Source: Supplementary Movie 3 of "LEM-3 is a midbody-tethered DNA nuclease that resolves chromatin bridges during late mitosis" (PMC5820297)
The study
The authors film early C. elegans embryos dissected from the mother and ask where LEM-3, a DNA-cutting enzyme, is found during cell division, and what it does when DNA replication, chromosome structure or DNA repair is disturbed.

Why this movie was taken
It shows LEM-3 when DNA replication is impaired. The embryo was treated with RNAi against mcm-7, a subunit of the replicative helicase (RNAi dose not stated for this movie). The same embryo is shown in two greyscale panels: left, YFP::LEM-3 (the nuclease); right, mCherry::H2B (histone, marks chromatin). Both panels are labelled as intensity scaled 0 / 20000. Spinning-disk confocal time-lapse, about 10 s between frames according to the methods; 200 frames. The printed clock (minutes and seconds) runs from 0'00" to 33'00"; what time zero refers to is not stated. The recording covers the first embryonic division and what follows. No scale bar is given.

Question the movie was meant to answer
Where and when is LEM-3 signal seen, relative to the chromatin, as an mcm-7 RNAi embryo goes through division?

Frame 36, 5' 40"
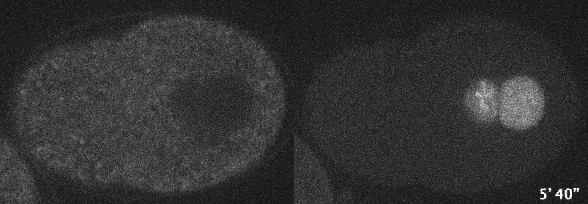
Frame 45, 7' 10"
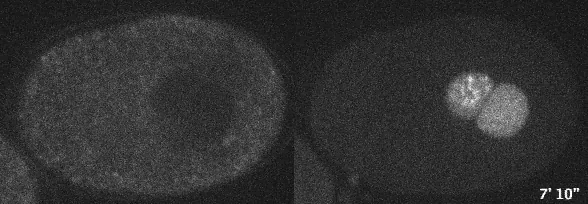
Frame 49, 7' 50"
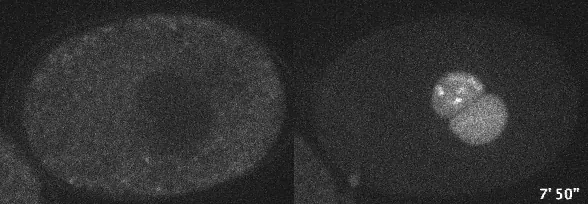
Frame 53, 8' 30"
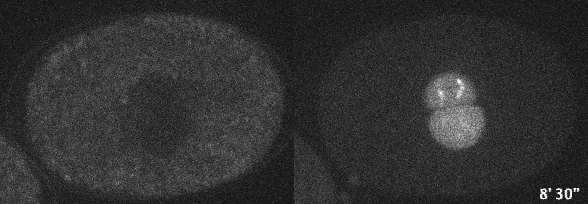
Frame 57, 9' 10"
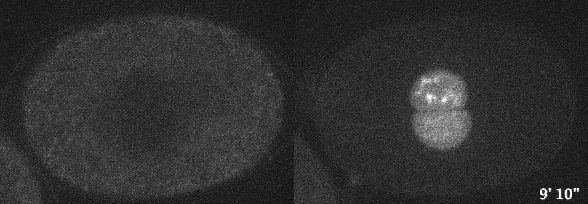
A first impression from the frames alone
Paternal genome stays uncondensed for minutes beside a condensing maternal genome in the same cytoplasm, and its half of the plate separates worst. Frames: H2B forms patches and threads in the oocyte pronucleus from about 3'30", while the touching sperm pronucleus stays smooth until about 10'10". At 10'40" to 12'00" the paternal chromatin is a loose, dim cluster, and the notes place the U-shaped link at anaphase onset (14'20"-14'40") on that side. Established: condensation in these embryos depends on replication, and both pronuclei share one cytoplasm, so the difference must be nucleus-autonomous. Inference: MCM-7 loss hits the paternal genome harder, perhaps because the oocyte pronucleus loads residual helicase earlier or the sperm chromatin must be remodelled first. A marker difference between maternal and sperm-derived H2B is less likely, because the texture differs as well as the brightness.

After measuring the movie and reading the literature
Sperm chromosomes condense late and bridge; bridge known
In a worm embryo short of a DNA-copying helicase, the sperm-derived chromosomes look smooth for minutes longer than the egg-derived ones and then form most of the first anaphase bridge, but bridges on sperm chromatin alone, and its weaker histone label, were already reported in 2015.

What is seen. In one mcm-7 RNAi zygote the oocyte pronucleus develops H2B patches and threads while the touching sperm pronucleus stays smooth. Texture rises from 0.09 to 0.18 in the maternal nucleus by about 8'20" and stays at 0.07-0.08 in the paternal one; the same measure rises in untreated daughter nuclei as they condense. The first reader's start, frame 23, falls in a stretch where the sperm nucleus is out of focus. At anaphase the link lies on the formerly paternal side: at frame 90 the gap holds 19% of lobe signal at the maternal edge and 86% at the paternal edge. In Movie 6, the only other opened movie with pronuclei, the maternal nucleus is patchy by eye and the paternal side again forms the link. That makes 2 of 2 embryos for the link, and 1 measured plus 1 by eye for condensation.

What speaks against a wider reading. Saturation makes Movie 6's texture values uninformative, with no difference measured. A capg-1 movie without mcm-7 RNAi also has a one-sided link, so the shape is not specific to replication. In Movie 7 the brighter part stays linked, parentage unknown. Movie 8 has unequal clusters without RNAi named. No untreated pronuclei were available.

What is already known. The 2015 study of the same depletion used the stronger mCherry-H2B staining of female chromatin to tell the parental chromatins apart, and scored embryos with bridges only on male chromatin as an intermediate class. So the worse segregation of the sperm genome is published, and the dim paternal cluster is at least partly a reporter difference, which the first reader had thought less likely. The same study warns that free nuclear H2B hides patches and found stronger early EdU in the male nucleus, against the idea that the oocyte nucleus starts earlier.

What remains. The minutes-long lag in visible condensation was not described in the passages I read. Wild-type male pronuclei show chromosomes about 240 s before envelope breakdown and about 90 s after condensin II loss, so a real delay is plausible. With a weaker paternal label it cannot be separated from poor visibility, and no cause was tested. The source paper does not discuss the pronuclear stage; its figures of this experiment start at anaphase onset. I rate the observation real, the bridge part already known, and the timing part a modest lead needing DNA dye and untreated controls.

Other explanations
1. Reporter difference alone explains brightness and texture (~0.45); it cannot explain which side stays linked. For: the published statement and Movie 8 (no RNAi named), with unequal clusters, 2.7-fold at frame 3, parentage unknown.
2. Normal asynchrony of the parents (~0.1): untested here; a wild-type male pronucleus normally condenses ~240 s before breakdown.
3. Focus (~0.05): true for frames 18-28 only; difference persists with both in focus.
4. One-sided link as a general geometric result of any bridging (~0.2): Movie 9, capg-1, shows it too (frame 18: 0.49/0.58/0.13), against specificity to replication. In both embryos with parentage, however, it was the paternal side, as published.

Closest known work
PMC4521082 (opened): same depletion, stage and organism. Reports condensation defect, bridges only on male chromatin in some graded mcm-7 embryos, stronger female mCherry-H2B, stronger early EdU in the male nucleus. Left over: in the passages read, no timing comparison of condensation between the two pronuclei; its figures and movies were not viewable and may show it.
PMC8714079 (opened): male pronucleus timing in wild type and after hcp-6 RNAi; no mcm-7, no male-female timing comparison seen.
PMC4491702 (opened): Drosophila HP1E, paternal genome late to condense and bridging; different cause.
PMC2652114 (abstract only): Wolbachia, male pronucleus defects.

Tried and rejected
Movie 6 pronuclear texture: 57% of maternal pixels saturated, 0.066 vs 0.062-0.076 in three frames (two of them identical), so the measure shows no difference there; only patches by eye. First midzone profile for Movie 6 was misplaced by the polar body and redone. Dimness as evidence of less replication: rejected, published label difference. Parentage in Movies 7, 8, 9: not assignable. In Movie 7 the brighter, larger part stays linked; if bright means maternal there, that is against the claim, but the image is saturated. Searches found no direct timing report. My first submission called this a new case; the Fig. 3 legend found afterwards changed that.

